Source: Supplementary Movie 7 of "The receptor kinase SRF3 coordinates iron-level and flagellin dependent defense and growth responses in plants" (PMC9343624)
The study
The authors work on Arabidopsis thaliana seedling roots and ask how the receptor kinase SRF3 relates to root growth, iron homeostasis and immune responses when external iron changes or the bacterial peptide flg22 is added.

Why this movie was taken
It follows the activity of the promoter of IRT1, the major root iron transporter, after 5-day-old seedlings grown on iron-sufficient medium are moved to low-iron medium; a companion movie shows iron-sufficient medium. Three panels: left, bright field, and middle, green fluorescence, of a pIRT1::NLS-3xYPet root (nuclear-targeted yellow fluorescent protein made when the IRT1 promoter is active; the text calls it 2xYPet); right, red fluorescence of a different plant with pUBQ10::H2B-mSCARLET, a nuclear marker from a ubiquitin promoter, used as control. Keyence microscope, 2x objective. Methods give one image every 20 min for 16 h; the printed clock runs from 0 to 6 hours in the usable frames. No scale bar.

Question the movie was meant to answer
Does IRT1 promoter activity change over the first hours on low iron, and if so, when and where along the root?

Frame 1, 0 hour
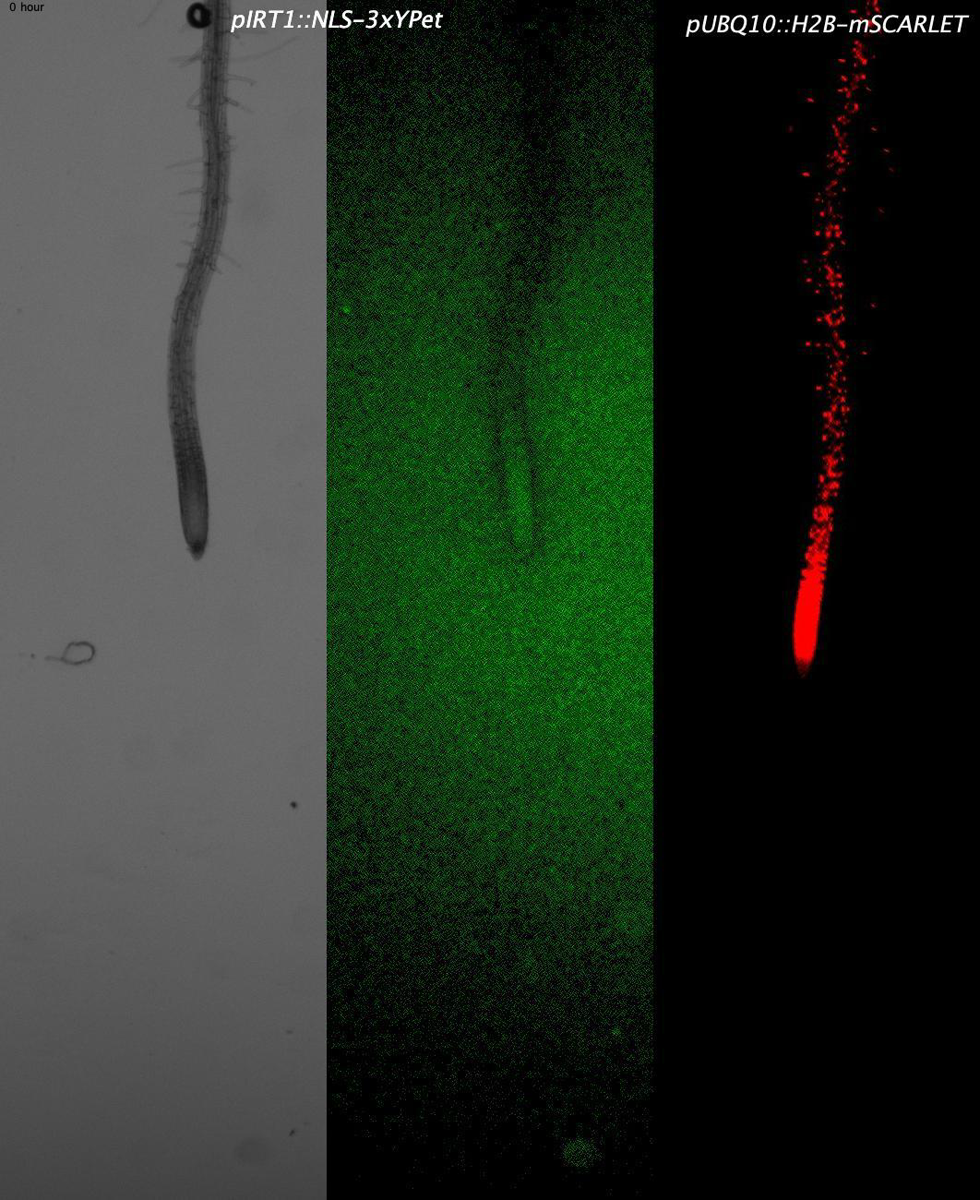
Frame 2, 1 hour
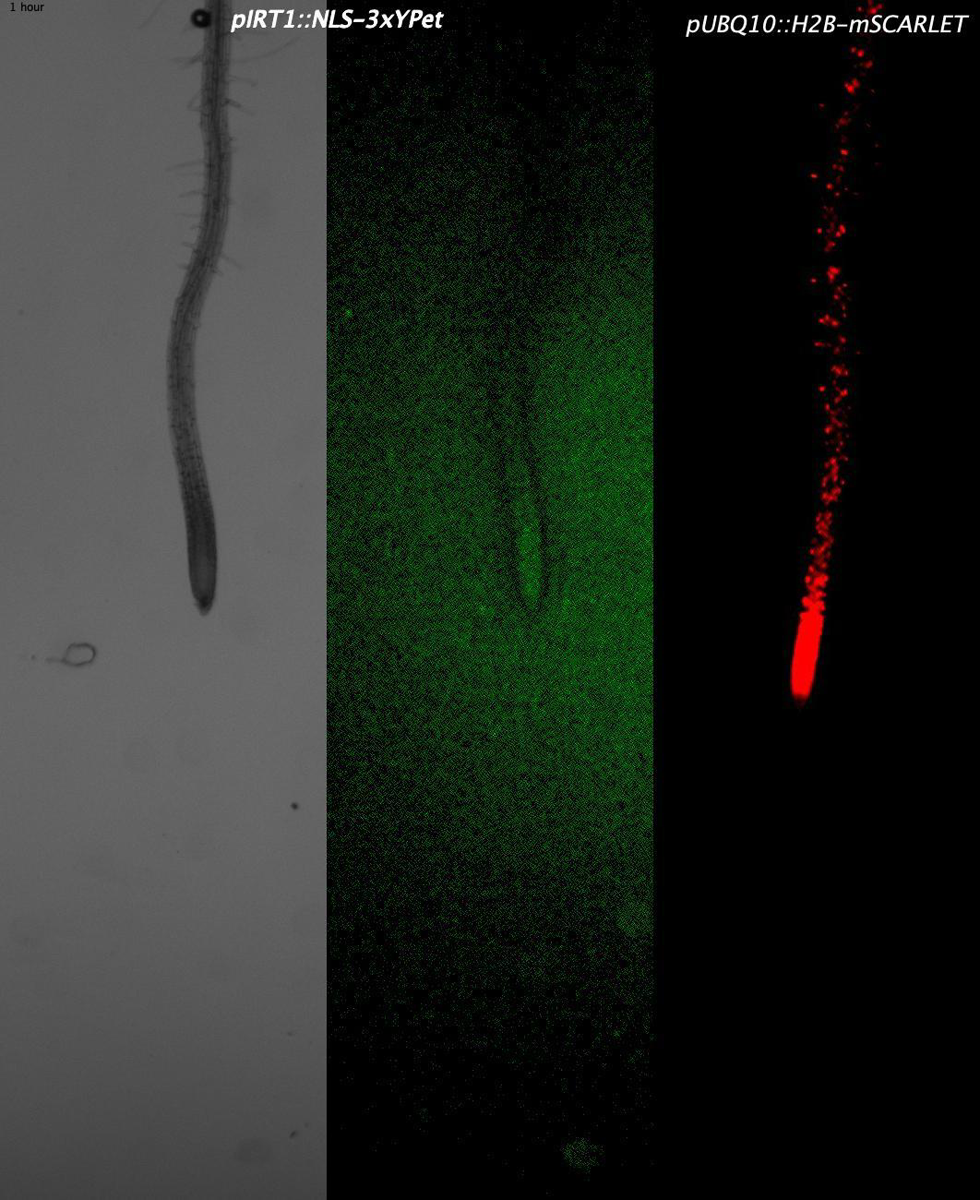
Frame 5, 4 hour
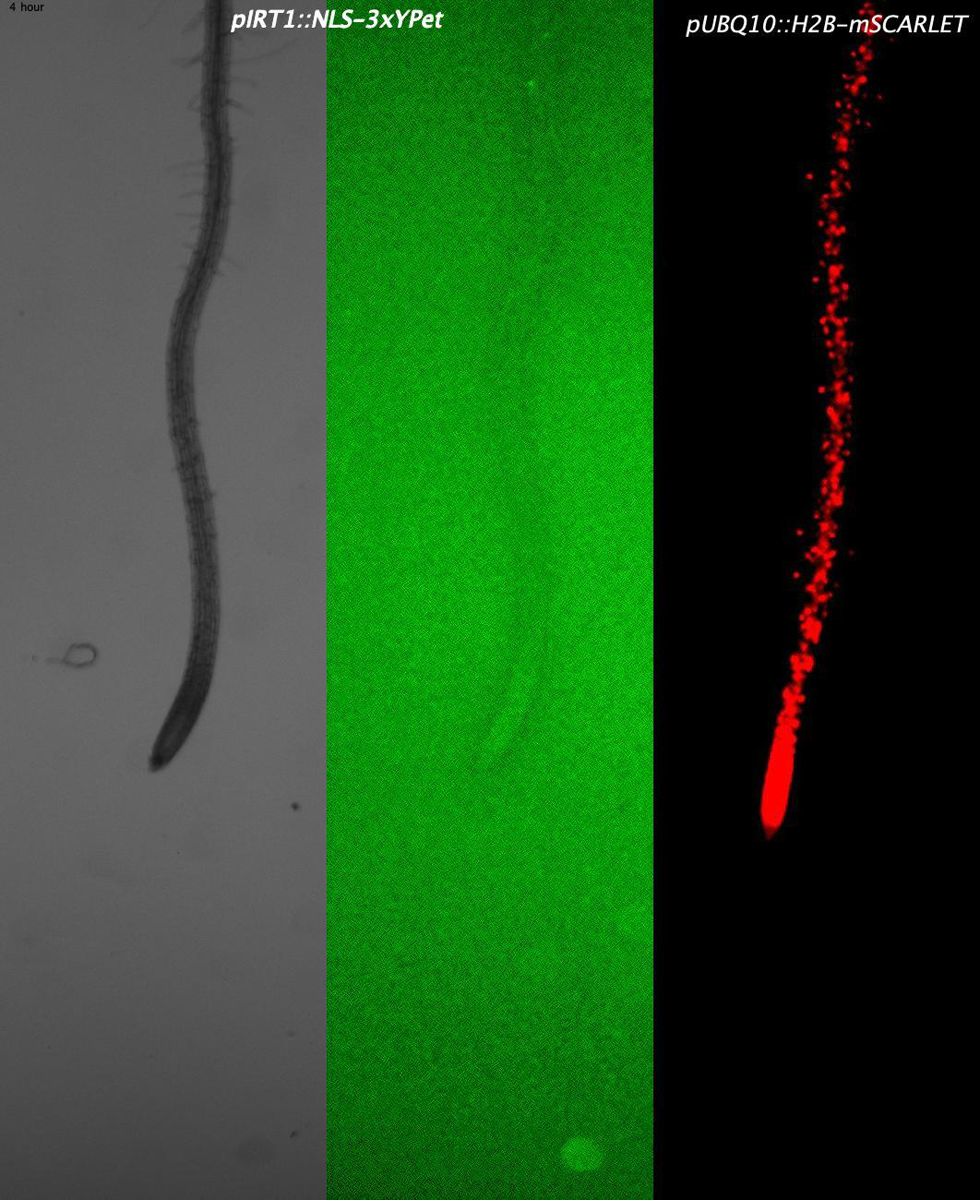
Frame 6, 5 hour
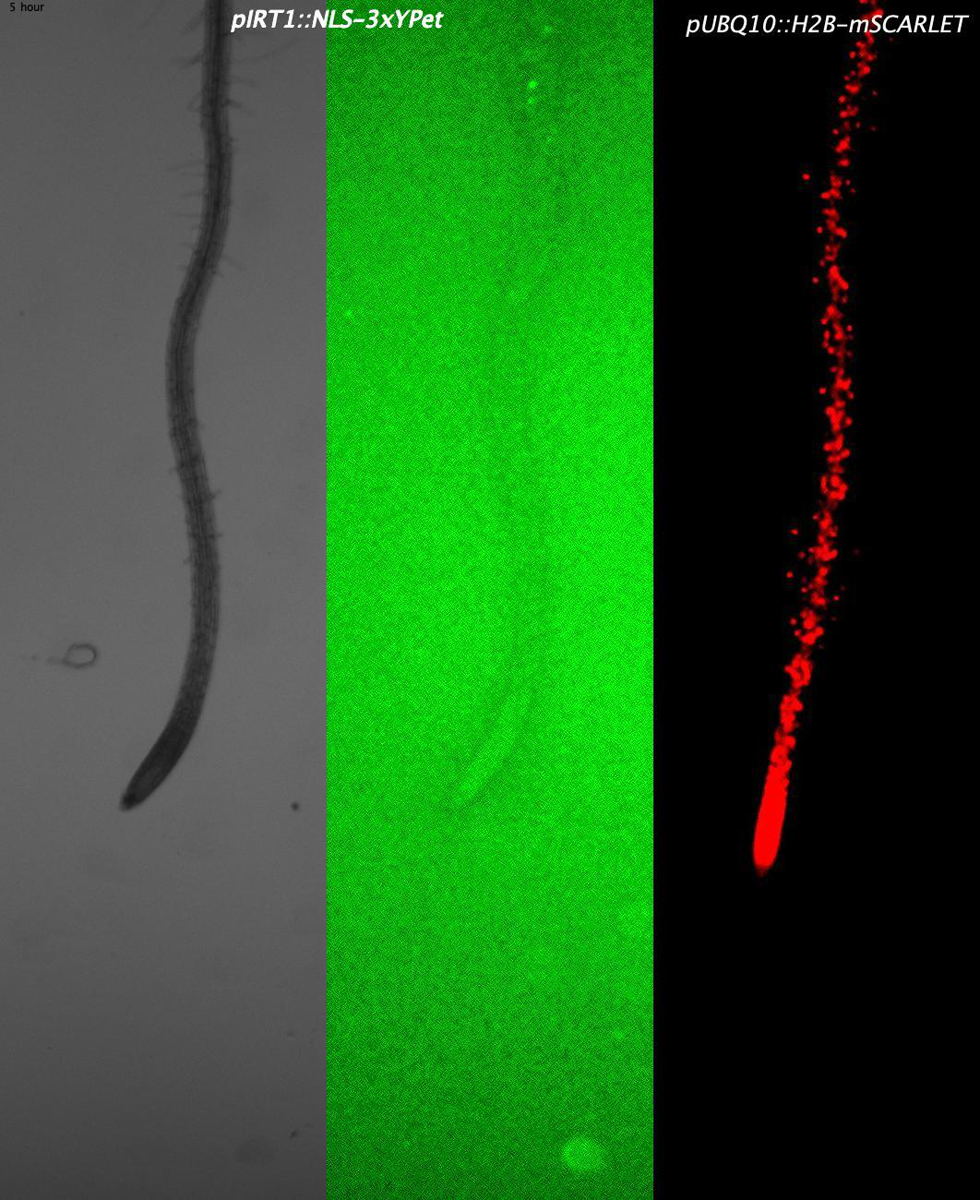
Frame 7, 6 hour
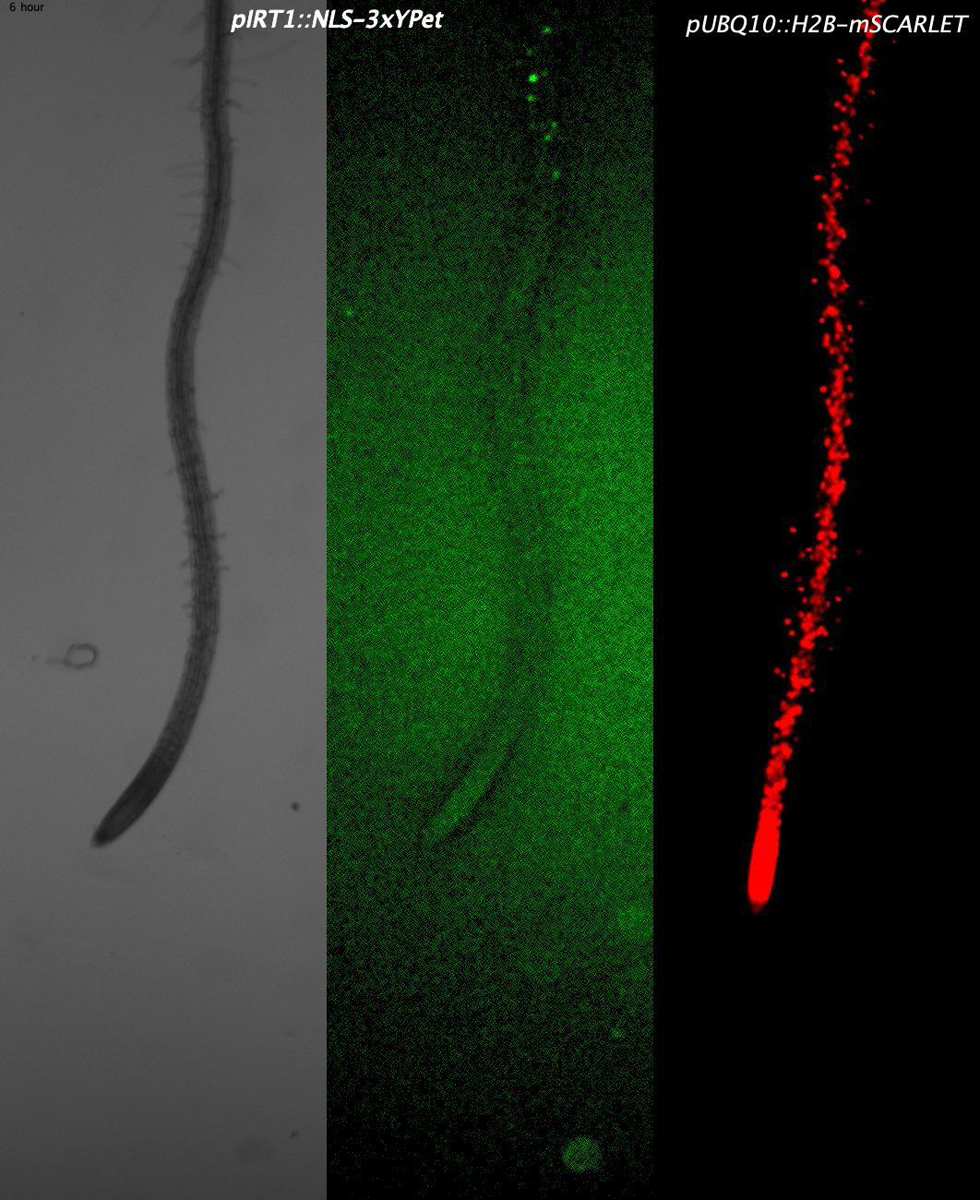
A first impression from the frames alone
IRT1 promoter activation starts in the oldest visible tissue and spreads toward the tip, opposite to the order of differentiation. Frames: no labelled nuclei stand out at 0 or 1 h. One point appears at 4 h, about three at 5 h and seven or eight at 6 h, all in the oldest hair-bearing stretch, while younger haired tissue and the elongation zone stay silent. My earlier notes on later frames put the front about 21 root diameters behind the tip at 8 h and 12 at 16 h, although the tip was itself advancing. In the tissue the front therefore travels faster than growth and is not just cells ageing past a fixed position. Established: IRT1 is expected mainly in the epidermis of the differentiation zone, and both local and shoot iron signals regulate it. Inference: a shoot-derived signal, earlier depletion of older cells' iron, or an age gradient in FIT/bHLH competence could set the order.

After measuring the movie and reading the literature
Iron-uptake gene switches on oldest tissue first
In the one low-iron root shown, the promoter of the main iron transporter switched on first in the oldest tissue in view and only hours later in younger tissue, gaining on the growing tip; why it did so, and whether other roots do the same, is untested.

Limits first: this is one low-iron root, with no second one to test, and nothing in the movies tests the cause.

When an Arabidopsis root is short of iron, epidermal cells behind the tip make the transporter IRT1. The movie shows when and where its promoter turns on after transfer.

The observation holds in this root. No nuclei are detected at 0-2 h. One or two appear at 3-5 h at the top of the field, in tissue that already bore hairs at transfer. At 6 h all 7 of 7 nuclei are still there; 25 are seen at 10 h and 83 at 16 h, ever closer to the tip. Of 18 nuclei in younger tissue already about 14.5-22 diameters from the tip at 6 h, none turned on before 8 h, although bright spots pasted there are detected. Across 73 nuclei, onset rises with tipward position (rho 0.74).

It is not a smooth wave. Median onset is nearly flat, 10-12.5 h, through the middle of the root, and some old nuclei light late. Before 5 h detection is poor. Display scaling changes between frames, so onsets are detection times.

Between 7 and 12 h the front closes from 27 to 15 diameters behind the tip, so ageing past a fixed point is not enough. From 12 to 16 h it closes only from 15.2 to 14.2. A gradient fits better than simultaneous onset with or without a maturity gate (AIC 93 against 122 and 149); adding the gate to the gradient does not help (96). That older cells respond sooner, and that new cells must first mature, is inference.

'Opposite to the order of differentiation' is mistaken: old cells differentiated first, so the order is the same. A shoot signal is not favoured over age-graded competence or local iron loss.

The iron-sufficient root shows no convincing nuclei. The flg22 root lights from 12-13 h, not oldest-first (45 nuclei, rho -0.34), with its edge also 14-15 diameters from the tip. Each is one root, and their dark upper fields could hide weak nuclei.

The paper plots only the percentage of roots with any signal in the apical 3 mm. Earlier work gives whole-root timing, a static absorption zone and static upper and lower domains for BTSL1 and BTSL2. Ten searches found no time course along the root.

The first test is to plot onset against position in the authors' other roots (68 low-iron; 73 flg22), then repeat with shoots removed.

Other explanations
Fixed distance from the tip only: nearly fits 12-16 h (15.2 to 14.2 diameters) but not 7-12 h (26.6 to 15.2), nor the 18 silent nuclei; about 15% as sole cause.
Light, focus or display: the dimmer top lights first and pasted spots are seen along the root from 5-6 h; about 5%. Focus along the root was not measured.
Simultaneous onset with slower reporter build-up in younger cells: young nuclei become as bright or brighter, but maturation was not measured and flat mid-root medians leave room; about 15%.
Older tissue above the field already active before transfer, with its zone extending: not excluded; the authors removed roots active in the apical 3 mm at time 0, so some roots do start active; about 30%, compatible with the main account.
Uneven contact or handling at transfer: not testable with one root.

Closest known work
Nearest opened: PMC6717287: under iron deficiency BTSL1 is active in the upper half of the root, BTSL2 in the lower half, mainly the root-hair zone. Same: iron response genes differ along the root. Different: other genes, static.
PMC2676303 (opened): whole-root response including IRT1 starts between 1 and 6 h. Same timing, no position.
PMC5110964 (opened): IRT1 mainly in epidermis and cortex of the absorption zone and root hairs; explains silence near the tip, static.
PMC9343624 (opened): same data, timing per root only.
PMC9465050 (opened, no passage matched; abstract) and PMC4153440 (abstract only): shoot-to-root iron signalling, a possible cause.
Left as new: the time order of IRT1 onset along one root. All ten searches were used and gave no such time course; paywalled work was not reachable.

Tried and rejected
Raw brightness comparison: rejected, display range is reset per frame. Common calibration from background: tried, not used because many frames are clipped at zero. Simple peak counts in Movies 6 and 10: not trusted, up to about 250 off-root peaks per frame; two-frame persistence was required for onsets, except for nuclei first seen at 16 h. Weak on-root peaks in Movie 6 at s 100-180: looked like background texture. Landmark registration reported a 22-46 px sideways jump from 5 h; the landmark and root hairs are in the same place in frames 1, 7, 12 and 17, so this was a registration error and no correction was made. Maturity gate added to gradient: no better fit.

